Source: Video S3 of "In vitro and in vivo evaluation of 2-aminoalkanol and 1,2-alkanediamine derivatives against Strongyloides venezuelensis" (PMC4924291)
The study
The authors test synthetic sphingosine-related aminoalcohols and diamines on cultured infective third-stage larvae (L3) of the parasitic nematode S. venezuelensis, and test selected compounds in infected mice.

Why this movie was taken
It is one of three movies of larvae in aminoalcohol 4 (2-(ethylamino)hexadecan-1-ol), at 24, 48 and 72 h; the opening card reads "Aminoalcohol 4, In vitro, 72 h". About a hundred decontaminated L3 in water were placed per well of a 96-well plate at 28 °C. Doses in the study were 1, 10, 35, 70 and 350 µM; controls were larvae in water or edelfosine. The last frame, very dark, is labelled 350 µM; other clips or doses are not confirmed, so follow the printed labels. Larvae were stimulated with direct natural light for 2 min and recorded on an inverted light microscope. No fluorescent marker is described. The 72 h is time after treatment, not movie length; frame interval and scale are not given.

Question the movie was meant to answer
Do the larvae move after 72 h with the compound, and does movement differ between any labelled conditions?

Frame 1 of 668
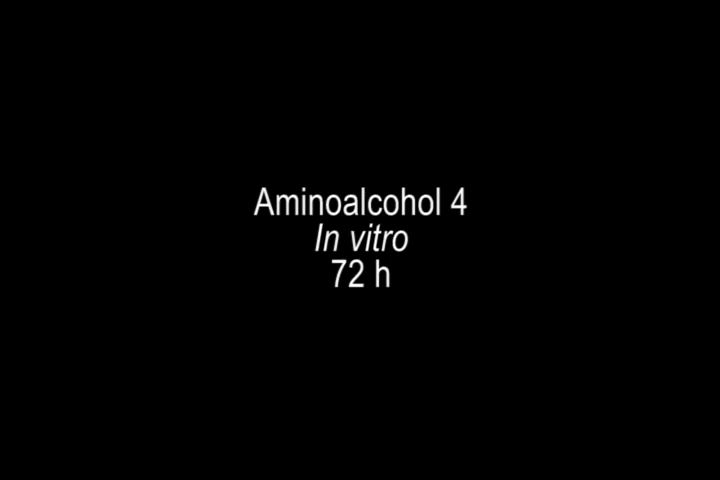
The system is the infective third-stage larva of *Strongyloides venezuelensis*, a developmentally arrested, non-feeding worm that lives on stored lipid until it penetrates a host's skin. From general nematode biology, longitudinal muscles beneath a tough cuticle pull against a pressurised body cavity. Motor neurons excite one side while relaxing the other, so bends travel along the body as undulations. A moving larva therefore shows that its nerves, muscles, energy supply and body wall still work together.

The experiment asks whether that machinery survives 72 h in aminoalcohol 4, an amphiphile with a sphingosine-like 16-carbon chain. Because these larvae do not feed, the compound probably enters across the cuticle or through body openings; it could then disturb membranes or sphingolipid metabolism, but movement alone cannot identify the target. The light stimulus matters because healthy infective larvae can rest motionless, so failing to respond when provoked is stronger evidence of harm than stillness alone. Even then, paralysis could look like death.

The larvae's present state is unknown: the opening card gives only compound, setting and exposure time, with no worm in view and no dose stated. The black field around the text says nothing about survival, and any comparison must wait for labelled clips.

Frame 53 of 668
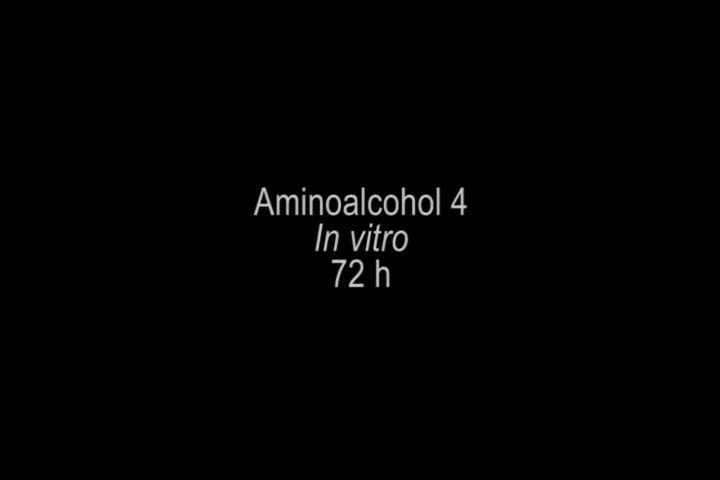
The larvae are still out of view, so their response to aminoalcohol 4 at 72 h remains unknown; only the title is fading, which is an edit rather than anything happening in the well. No dose or control label has appeared, so nothing yet supports or weakens the idea that the compound disables movement.

When worms do appear, posture and motion will need to be read together. From other nematode work, travelling bends mean coordinated nerve and muscle activity, whereas weak twitching of the head or tail suggests that some muscle still contracts after coordination has failed. A straight, motionless body would fit death or flaccid paralysis, but a resting larva can look similar, so only lack of response to the light stimulus would point toward harm.

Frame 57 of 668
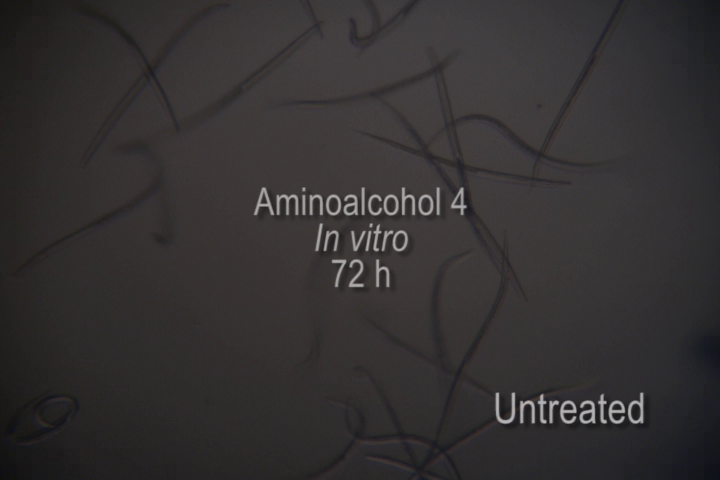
The untreated larvae, presumably the water controls, provide the baseline for what three days without food or compound does to this worm, and several already bend as they come into view. The long larva in the upper centre flattens from a sagging curve, the faint, out-of-focus larva in the middle of the group changes from an open C to a different curve, and a kinked larva in the lower cluster reshapes. These changes differ from worm to worm while straight neighbours hold still, so brightening at the fade-in cannot explain them.

Other worms hold a hook, shallow S-bends or a tight coil, which could reflect unequal muscle shortening, although a still posture alone cannot prove active contraction. Several lie nearly straight in this untreated group, so straightness by itself is weak evidence of drug damage, and the comparison must rest on motion. The slender outlines look intact, with no obvious rupture. The compound's name overlaps the scene as the heading for the whole movie, so nothing here shows its effect.

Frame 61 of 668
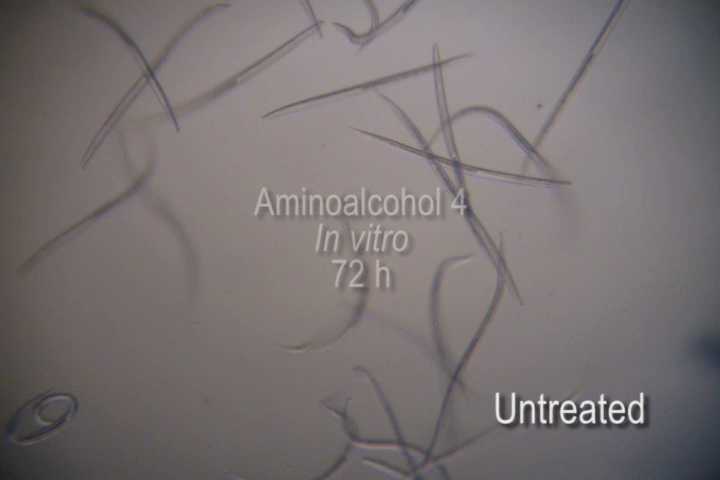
Several untreated larvae are actively bending, so nerve, muscle, energy supply and body wall still work together after 72 h in water. The long larva in the upper centre straightens further, from a shallow curve to nearly straight. The arched larva beside it swings its free end from pointing outward to curling down, and the hooked larva at the top edge opens its bend. The faint larva in the middle of the group sweeps into a clear C.

These larvae change in different ways while a nearby speck and many neighbours hold still, so drift or flow is unlikely. Probably muscle shortens on one side as the other relaxes, with the pressurised body helping it straighten. The final image repeats the one before it, so the apparent halt is not a pause by the worms, and two distinct poses cannot show a travelling wave.

The coiled larva and several straight ones remain still. They may be resting, so the control itself is mixed.

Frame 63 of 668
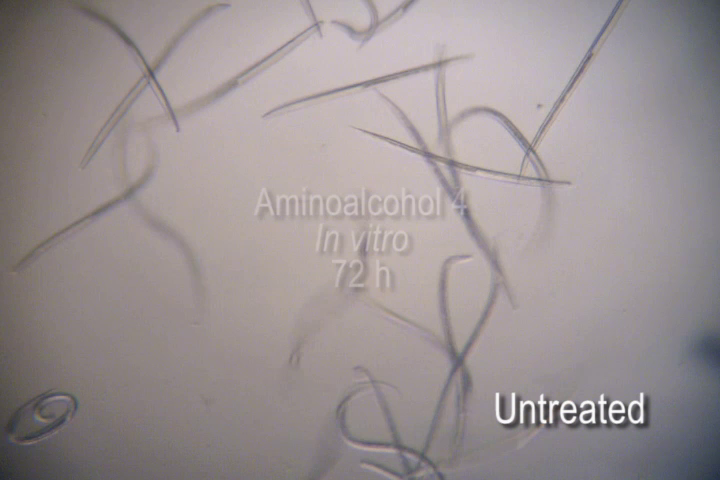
The untreated larvae keep bending, and some now reverse or reshape their curves, which fits alternating muscle activity on opposite sides of the body rather than a slow relaxation. The faint larva in the middle of the group gives the best evidence: its lower half, which swept outward in a C, now arches the other way with its end pointing down. Its blur probably reflects fast movement or lifting out of focus. In the lower cluster, a sharply kinked larva opens into a broad loop, and the arched larva curls its free end further under.

The crossed pair, several straight larvae and the nearby speck stay put, so flow is still unlikely. The coiled larva's inner turn shifts slightly, so it is not wholly at rest. The reversal hints at undulation, but two poses cannot show a bend travelling along the body. The control clearly moves after 72 h, though unevenly.

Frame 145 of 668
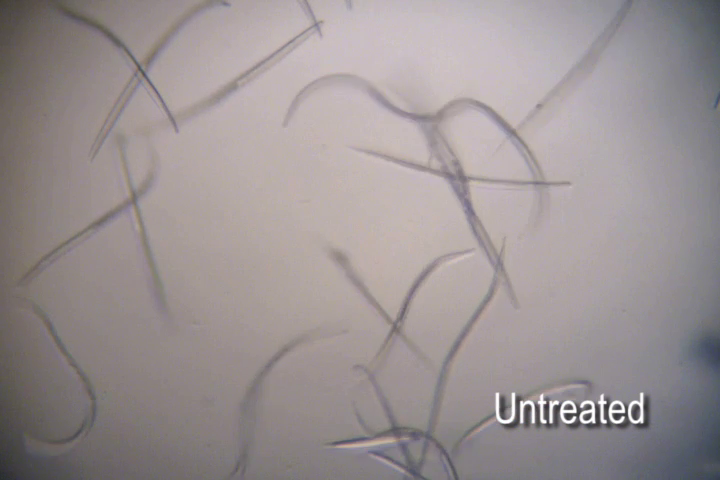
The untreated larvae are now thrashing in repeated cycles, so their motor circuits, muscles and energy supply can sustain movement after 72 h in water. The long larva in the upper centre beats most regularly, switching between an arch and a sag and returning to the arch about every 24 frames. The arched larva beside it swings its free end outward and tucks it back under several times. This probably reflects muscles on opposite sides shortening in turn, with the pressurised body helping recoil.

The coiled larva opens, loops again, stretches almost straight and finally hooks, so it had been holding a reversible posture. Opposing bends in the long larva fit undulation, although overlapping bodies prevent me from following one wave from end to end.

The straight larva at the upper right stays put for most of the interval, then shifts and blurs late while the nearby speck holds its place; it had probably been resting. One of the crossed pair also proves active, bending its lower half sharply aside and recovering, and an out-of-focus larva below it hooks both ends. Its partner hardly changes, so activity remains uneven.

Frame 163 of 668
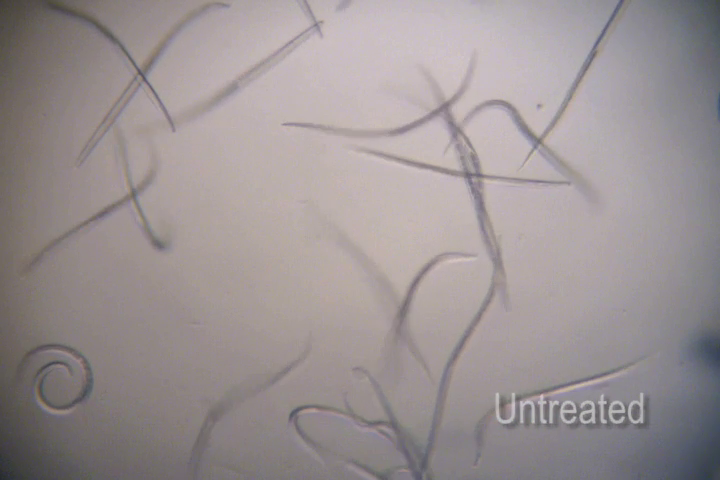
The untreated larvae keep thrashing, with different motor patterns from worm to worm. The larva that had straightened to a hook winds steadily into a tight spiral, probably because muscles along one side stay shortened while the opposite side yields. It uncoiled earlier, so a coil here is a reversible posture in a healthy-looking worm. Coiling in treated larvae would not by itself indicate drug damage.

The long larva in the upper centre does the opposite: its arch flattens, then its middle drops within a few frames into a sag with the far end lifted, another reversal that supports alternating contraction of opposing sides. The neighbouring arched larva keeps its crest and only swings its free end outward. In the middle of the group, a straight larva bends sharply and straightens again.

The out-of-focus larva below the crossed pair looks shorter with darkened, hooked ends, probably because it bends out of the focal plane. The last two images are nearly identical, a repeated picture rather than a synchronized rest.

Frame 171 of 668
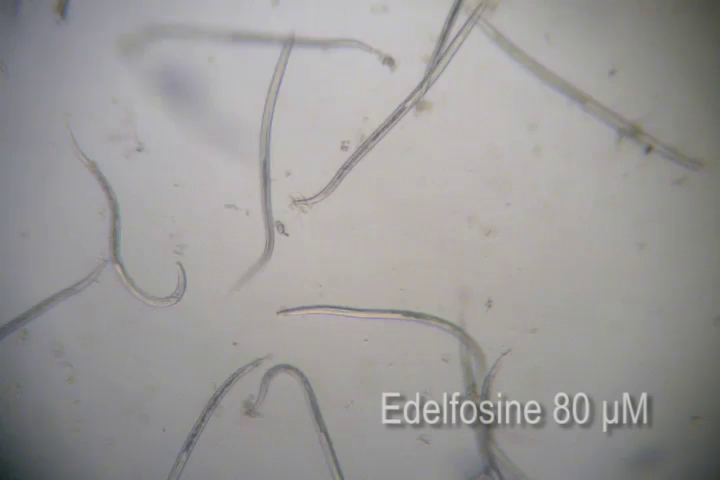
The untreated larvae keep bending until their clip ends. The faint larva in the middle of the group curves and then straightens, and the one at the lower right draws its nearly straight body into an arch. The spiral larva stays tightly wound.

A different group, in 80 µM edelfosine, then appears. Edelfosine is a synthetic ether phospholipid that acts on cell membranes; in schistosomes it collects in the tegument, permeabilises membranes and impairs motility [PMC4193788], so here it probably serves as the active reference drug. These larvae remain long and mostly unbroken, some straight and some hooked. Several carry ragged clumps at one end or along the body, absent from the controls. The clumps could be leaked contents, damaged cuticle or debris that stuck; particles also lie loose around the worms.

One pose cannot show paralysis, and hooked bodies may be fixed postures, so the test is whether they bend next.

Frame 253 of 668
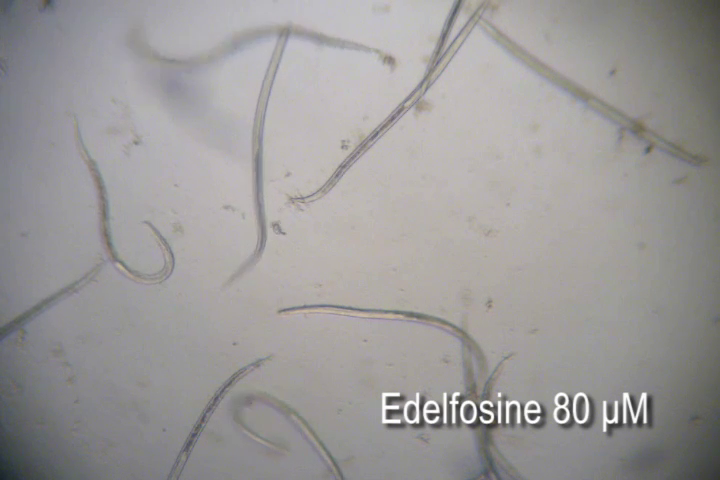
The edelfosine-treated larvae are not all paralysed: at least three still bend, so nerve, muscle and energy supply remain functional in part of this group. The larva at the upper left arches, reverses through an S into a deep U, then arches again, roughly one cycle in 54 frames. As the U forms, its downward bend shifts along the body toward the clumped end, which fits a travelling wave driven by alternating contraction of opposite sides. That clumped end stays nearly fixed, perhaps stuck or simply not contracting. The hooked larva tightens and reopens its hook, so that posture was not rigid. The lower larva unfolds, sweeps across its neighbour and curls back, carrying its clump on the tip throughout; the clump is therefore firmly attached and does not anchor this worm.

The upright larva shifts and flexes its lower end, but largely in step with the larva crossing its top, so it may be partly pushed. The crossed pair, the straight larva beyond them and several others barely move, consistent with paralysis, death or rest. Edelfosine may therefore affect individuals unequally, but resting controls make this small sample inconclusive.

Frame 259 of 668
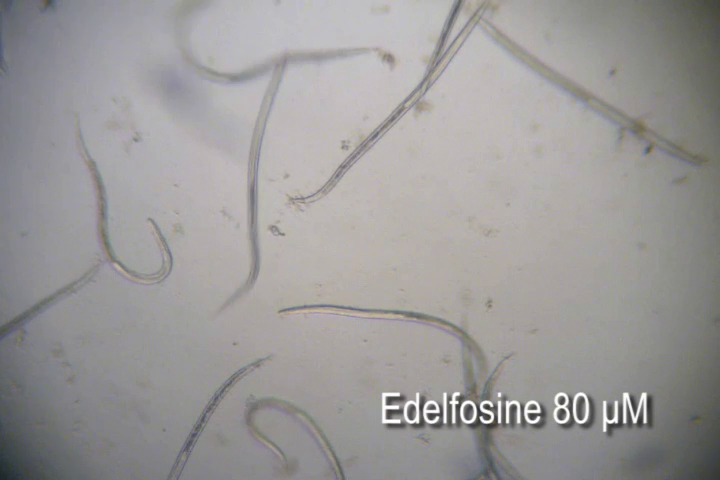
The edelfosine-treated larvae keep bending, and the upper-left larva begins to repeat its earlier stroke. Its downward bend again moves along the body toward the clumped end, replacing the arch that was there. This fits a travelling bend, with muscle on one side shortening in successive segments while the other side yields, though the free end also shifts, so some of the change may be the whole body moving. The clump stays put, consistent with an anchored end. A repeated stroke suggests that this worm's motor pattern is still rhythmic.

The upright larva slides nearly lengthwise as the crossing larva drops, with little change in its own shape. That strengthens the view that it is mostly being pushed. The lower larva's free end swings outward within its loop, and the hooked larva opens only slightly.

The crossed pair and the straight larvae remain still. The last two images are nearly identical, so the apparent halt of every worm at the end is a repeated picture and not paralysis.

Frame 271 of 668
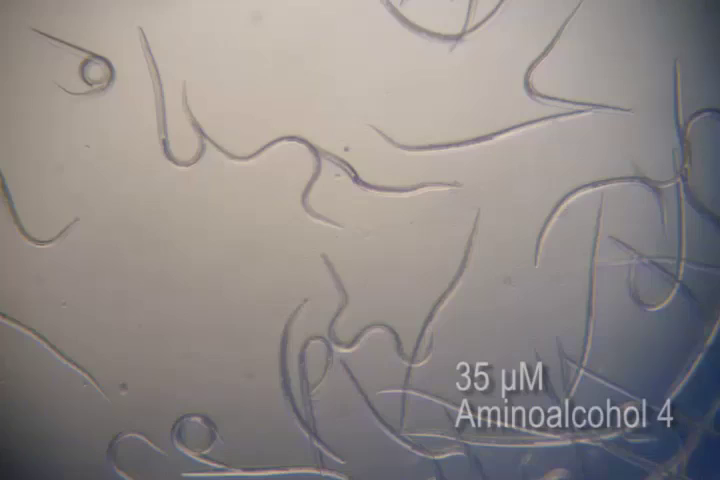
The edelfosine-treated larvae keep bending until their clip ends. The left larva's hooked end uncurls until it stands upright, and the lower looped larva blurs and reshapes into a broad arch, probably by lifting out of focus. The upper-left larva deepens its bend while its clumped end stays nearly fixed. The crossed pair and the straight larvae still do not respond visibly.

A new group then appears in 35 µM aminoalcohol 4, the first test dose shown. These larvae have smooth, continuous outlines without the ragged clumps seen in edelfosine, so there is no obvious rupture. Some are tightly coiled, several carry alternating bends, and others are nearly straight, much like the controls. Alternating bends would fit patterned muscle activity, but a body could also have stiffened in that shape. Their thinner appearance probably reflects lower magnification, not shrinkage. Whether this dose stops movement remains unknown from one pose.

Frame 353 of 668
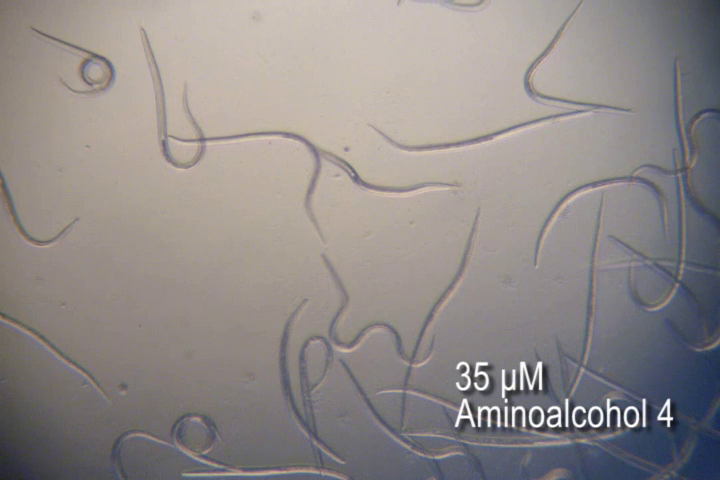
A few larvae in 35 µM aminoalcohol 4 still bend at 72 h, so the dose has not abolished nerve and muscle function in all of them, but their movement is sparse and mostly slow. The wavy larva in the upper centre loses its bend early and then changes little, while its lower end gradually straightens. At the right edge, one larva gradually turns its thin tip over an arched neighbour. Below it, another curls its free end into a hook and then draws back, so it both bends and reverses. The worm at the top edge withdraws, and one in the lower left extends its tip toward the coiled larva until they touch.

Most of these are single, gradual changes, unlike the controls' repeated thrashing over a similar number of frames. That suggests weakened motor drive or muscle, perhaps from membrane disturbance or low energy, though playback speed may differ.

Most others, including the coils, the sharply bent worm and the zigzag larva, hold their poses. The zigzag's fixed bends are therefore not evidence of ongoing undulation. Rest, paralysis and death remain possible, since outlines stay intact.

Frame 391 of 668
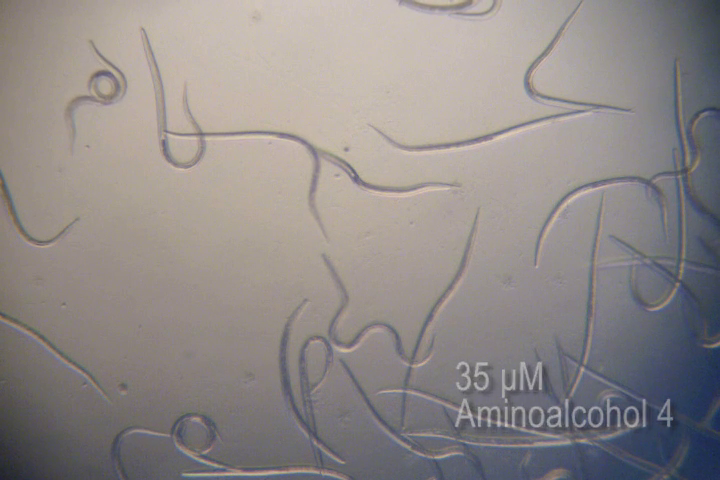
At least one tightly coiled larva in 35 µM aminoalcohol 4 is actively moving, so coiling here is not simply rigid paralysis. The upper-left coil keeps its ring closed while its lower end unhooks and swings down quickly; its upper end then shortens and turns upward more slowly. As one arm lengthens while the other shortens, the loop seems to shift along the body, or the body to slide through it. Either probably needs muscle shortening in successive segments, which suggests some coordination survives. Having held its pose until now, this larva was probably resting. The lower-left coil barely changes.

The worm at the top edge brings more of its curved body back into view, the lower hooked larva at the right edge mostly withdraws, and the one above it hooks its tip further down over its neighbour. The zigzag, sharply bent and long central larvae hold their poses. At this dose activity persists in a minority, sparser than the controls' thrashing, with the inactive worms unresolved between rest, paralysis and death.

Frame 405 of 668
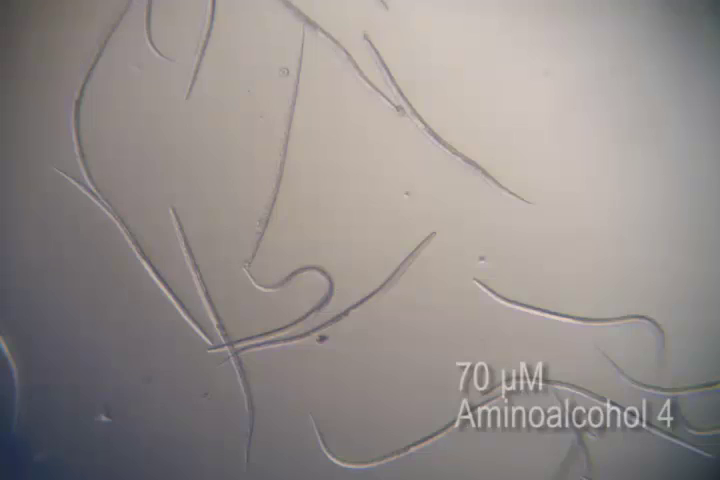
The larvae in 35 µM aminoalcohol 4 make only small, slow movements before their clip ends. The tip hooked over its neighbour at the right edge keeps creeping back, and the lower arm of the coil that had been sliding bends slightly; the others hold their poses. The controls and some edelfosine worms were still bending widely up to their cuts, so this fits weak, intermittent motor output at this dose rather than a complete stop.

A new group then appears in 70 µM. Most larvae lie straight or gently curved, one keeps a pronounced S-bend, and none in view is tightly coiled. Less muscle tone could leave bodies extended like this, but straight worms were also common in the controls and different individuals are being compared. Outlines remain largely continuous. One slender upright larva looks granular along much of its length, with particles at its lower tip, perhaps from internal breakdown or attached debris. Whether doubling the dose weakens the motor system further depends on whether these worms now bend.

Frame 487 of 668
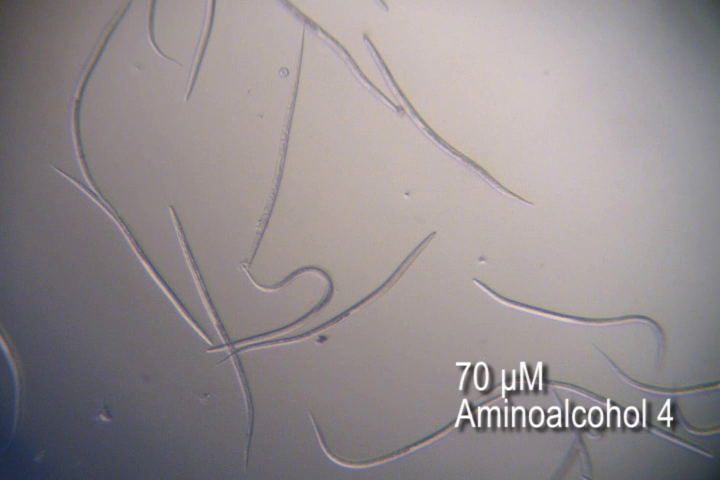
The larvae in 70 µM aminoalcohol 4 are almost motionless, which suggests that their motor system has failed more completely than at 35 µM, where a few worms bent, hooked or slid over a similar number of frames. One exception is slight: a curved larva at the top edge creeps sideways, more at the visible edge than at its tip, by a fraction of its body width, then slows. The free end beside it moves far less. Neighbours hold still, so this is not field drift. It could be feeble muscle activity beyond the view, or slow recoil or a nudge to an inert body.

The S-bent larva and the one with a curled end keep their curves throughout, so these are held postures rather than moments in an undulation.

The slender upright larva's granular texture extends along much of its body, and some neighbours look grainy too while others stay smooth. Internal breakdown, perhaps after membrane damage, could cause this, but stored lipid droplets can also look granular. Outlines remain largely continuous, so the worms need not rupture to stop moving. Death is plausible, but paralysis would look the same, and rest cannot be excluded for individual worms.

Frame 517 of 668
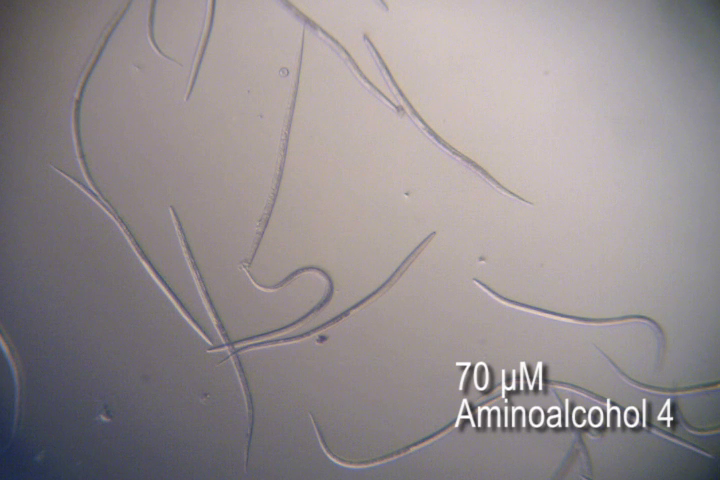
The larvae in 70 µM aminoalcohol 4 are still, and the creeping of the top-edge larva has now all but ceased. The longer stillness strengthens the case that this dose has nearly shut down motor output. No worm visibly bends and no head or tail tip twitches. The S-bent larva and the one with a curled end keep the same curves, and larvae that cross or touch keep the same contact points.

Individual controls and 35 µM worms also rested, but some neighbour was usually active. A field this quiet, reportedly after light stimulation, therefore makes shared rest less likely than paralysis or death, although this is one field at one time.

The held bends need no ongoing contraction, because a stiff cuticle or contact with the well floor could preserve a worm's last posture. Body outlines and the granular texture also stay the same, so I see no rupture or progressive breakdown. Whether nerve, muscle or energy supply failed first cannot be told from stillness.

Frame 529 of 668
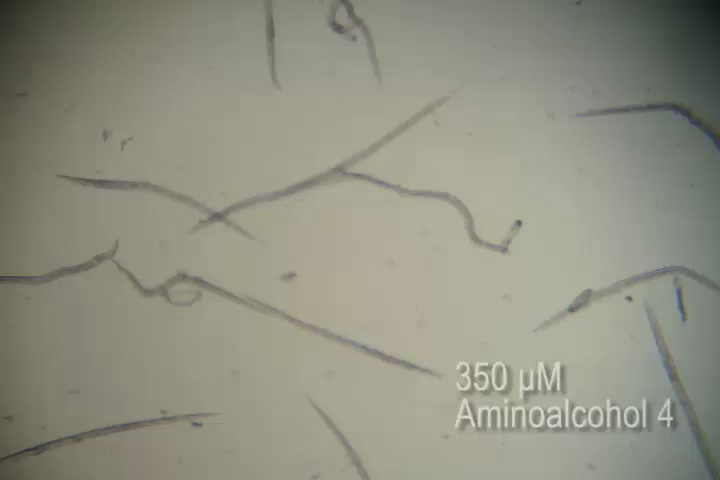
The larvae in 70 µM aminoalcohol 4 stay motionless until their clip ends: every bend, tip and crossing point holds, so I see no late recovery of motor output.

The group that follows, in 350 µM, shows damage to the body itself. Several larvae bend at abrupt angles instead of smooth curves, and one ends in a sharp fold with a pale, dark-tipped segment. A pressurised nematode normally resists kinking, so these bodies have probably lost internal pressure as membranes or body wall failed. At this dose the amphiphile may act partly like a detergent, though shape cannot prove that.

An oval mass lies on one worm near its end, and a pale loop adjoins another. These could be escaped contents, lifted cuticle or attached debris, and the short dark rods nearby might be body fragments. Other larvae remain long and fairly smooth, so damage looks uneven. The picture is soft just after the cut, and one pose cannot show whether any worm still moves.

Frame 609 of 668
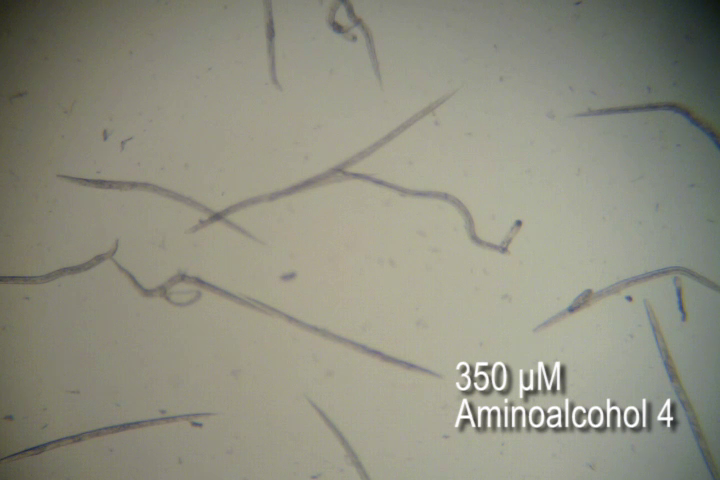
The larvae in 350 µM aminoalcohol 4 make no movement: no body bends, no tip twitches, and every crossing and contact point holds, so motor output appears absent in this field. Not even the slight creeping seen at 70 µM occurs. Here the stillness comes with abnormal bodies, such as the sharply folded pale end and angular bends, which makes death more likely than simple paralysis or rest.

As the image sharpens, the oval mass proves granular and lies against a body that continues past it to a tapered tip. It could be contents pushed through a local break or debris stuck to the cuticle, but it does not grow, so no active leakage is visible. The damage probably arose long before: in the companion movie at 24 h, larvae at this dose were already motionless and some sharply bent. Several outlines remain long and continuous, perhaps because the tough cuticle outlasts the cells inside.

